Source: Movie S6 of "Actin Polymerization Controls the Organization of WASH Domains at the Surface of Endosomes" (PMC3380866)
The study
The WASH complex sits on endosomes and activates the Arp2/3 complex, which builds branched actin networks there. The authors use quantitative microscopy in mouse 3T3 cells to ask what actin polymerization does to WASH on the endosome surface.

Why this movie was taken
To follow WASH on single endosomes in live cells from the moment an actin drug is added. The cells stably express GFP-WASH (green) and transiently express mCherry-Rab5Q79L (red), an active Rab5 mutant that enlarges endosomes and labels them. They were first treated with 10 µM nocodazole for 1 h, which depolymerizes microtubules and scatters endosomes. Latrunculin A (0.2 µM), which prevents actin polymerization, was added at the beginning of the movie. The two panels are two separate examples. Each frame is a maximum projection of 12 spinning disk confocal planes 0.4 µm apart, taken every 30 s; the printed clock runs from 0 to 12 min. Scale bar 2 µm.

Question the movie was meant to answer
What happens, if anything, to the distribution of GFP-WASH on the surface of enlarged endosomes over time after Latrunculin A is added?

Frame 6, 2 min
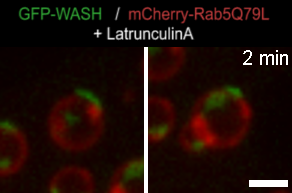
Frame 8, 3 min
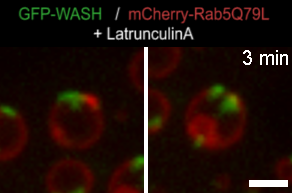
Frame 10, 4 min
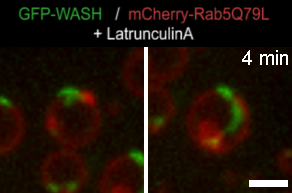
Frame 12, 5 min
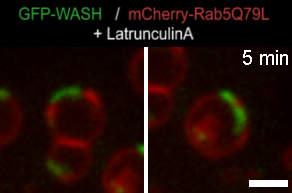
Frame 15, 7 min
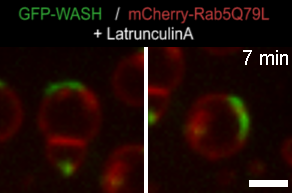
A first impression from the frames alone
Receiving endosomes grow more than their partners' volume explains, but about as much as their membrane area would allow. From the diameters in the notes, a 2.6 µm and a 1.3 µm sphere merging at constant volume give about 2.7 µm, whereas constant total area gives about 2.9 µm; the second endosome reaches about 2.85 µm. For the first, 2.45 µm plus a partner of about 2 µm gives at most about 2.85 µm by volume even if fully emptied, yet it reaches nearly 3 µm with the partner not empty. Area conservation allows about 3 µm. This suggests that added membrane is inflated by fluid entering across the membrane, so delivered membrane would set final size. Lumen osmolytes or ion transport could supply the driving force, and loss of an actin shell may make swelling easier. This is a rough budget: an error of 0.1 µm matters, shapes are only known in projection, and uptake of other small vesicles is possible.

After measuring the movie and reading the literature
Two merging endosomes outgrow their combined volume
In both of the two endosome mergers that could be measured after actin was blocked, the larger endosome became about 15 to 25 percent bigger in estimated volume than the pair had been, close to what their combined membrane could enclose, but the images are flat projections and fluid entry itself was not tested.

What sets the size of an endosome after it takes in another? If contents simply pool, volume is conserved and membrane is left over. If membrane pools and the compartment re-inflates, area is conserved and volume must rise, which needs fluid from the cytosol.

True volume and fluid entry were not tested here: the files are maximum projections without a lumen dye, and no merger without Latrunculin is available. What follows is a projected budget of 2 of 2 measurable mergers in one movie.

On the left, a receiver flat at 2.44 µm for 4.5 min in the drug meets a 1.98 µm partner. A flat interface forms, the partner shrinks to a cone, and the receiver grows to about 2.9-3.0 µm. Revolving both traced membranes about their axis, summed volume rises 16-19%, or 15% if only frame 11 is the baseline, while total area stays within about 3%. In simulations traced the same way, constant volume gives a 1-3% rise and a 12% fall in area; constant area gives flat area and rising volume. The data follow the second pattern. On the right, volume conservation predicts 2.75 µm and area conservation 2.96; 2.96 is observed.

Some measurements go the other way or are weak. A fixed-threshold outline showed no volume gain; rim dimming explains this, but the corrected outline rose only 1-2%. The right receiver dips in frames 14-17. A half-visible neighbour grew with no partner in view, so growth independent of merger is not excluded, although its added membrane probably came from outside the crop. The left receiver gains a second contact from about frame 19-20, after most of the excess. Endosomes can be flattened, and a 20% loss of height would mimic the gain.

So the observation stands in projection, and constant area is the better description of these two events. Fluid entry is an inference from geometry; osmolytes, ion transport and a lost actin shell are speculation.

The source paper reports larger endosomes after Latrunculin in fixed cells and uses this movie only for WASH coalescence; I found no merger budget in what I read. The nearest opened work describes slow bridge fusion, promoted by cytochalasin, and models large vesicles as maximising volume at given area. What is left as new is a small measured example. Full z-stacks and dilution of a lumen dye, with and without Latrunculin, would decide.

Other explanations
1. Flattening in z (~20% loss of height): width grows without volume gain. For: the paper's 3D view shows a strongly flattened carrier endosome (Movie S5), and in the right pair the partner may lie above or below the receiver and press on it. Against: the Latrunculin example is rounder (n = 1 each, different cells), and flattening would have to coincide with both mergers. Not excluded. ~25%.

2. General drug- or light-induced swelling independent of merger. For: the half-visible left-edge endosome grew from ~2.3 to ~3.07 µm in frames 7-25 with no partner in view; this may meet the first reader's own refutation criterion. Against: the fully visible left receiver was flat for 4.5 min before contact; stretching cannot supply ~80% more membrane area (established membrane mechanics), so the neighbour probably received membrane outside the crop (inference). ~10%.

3. Extra vesicles or a second partner. For: small dots near the right receiver; second left contact from frame 19-20. Against: +9 to 13% on the left precedes it; dots add little volume. ~10%.

4. Measurement bias from blur or dimming. For: outline methods show a much smaller change. Against: simulated tracing bias is 1-3%. ~5%.

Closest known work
Nearest opened: PMC11498936 (eLife 2024, yolk sac endoderm; parts read). Same: live slow 'bridge fusion' in which a vesicle gradually shrinks into its partner; cytochalasin D slows homotypic fusion and turns about a third into bridge fusion; its model uses membrane area as the size measure and, for large vesicles, lets osmotic pressure favour the largest volume. Differs: late endosomes/lysosomes, no Rab5Q79L or Latrunculin, and in the parts I read no measured volume or area budget. Left as new: only a projected area/volume budget for 2 mergers.
PMC8610251 (PLoS ONE 2021; opened at keyword passages): individual and total lysosome volume per cell during coalescence; actin depolymerization there prevents coalescence. No single-merger budget.
Not opened, abstract/opening only: PMC9203271 (ion efflux shrinks macropinosomes), PMC6299085 (yeast intralumenal fragment pathway), PMC3098849 (actin drugs enlarge early endosomes).

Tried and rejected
- Fixed-threshold outline: indicated constant or slightly falling volume; discounted because the rim dims and the outline lies ~7 px outside the membrane. The rim-relative version shows only a 1-2% rise: direction fits constant area, size is weak evidence.
- Chord profile of the partner followed noise near the axis; replaced by closed-contour tracing.
- First simulation clipped the early partner because its search radius was smaller than that used on the data; it suggested a ~11% spurious volume rise. Rerun with matched settings gave 1-3%.
- Frame 10 as baseline: partner at the image border; frame 11 alone lowers the late rise to 15%.
- Left-edge neighbour as undocked control: half visible, docking state unknown; not decisive and possibly contrary.
- Top-right neighbour: fits failed in some frames; it grew ~2.2 to ~2.3-2.5 µm, with possible docking out of field.
- mCherry per area as a membrane budget: prevented by dimming.

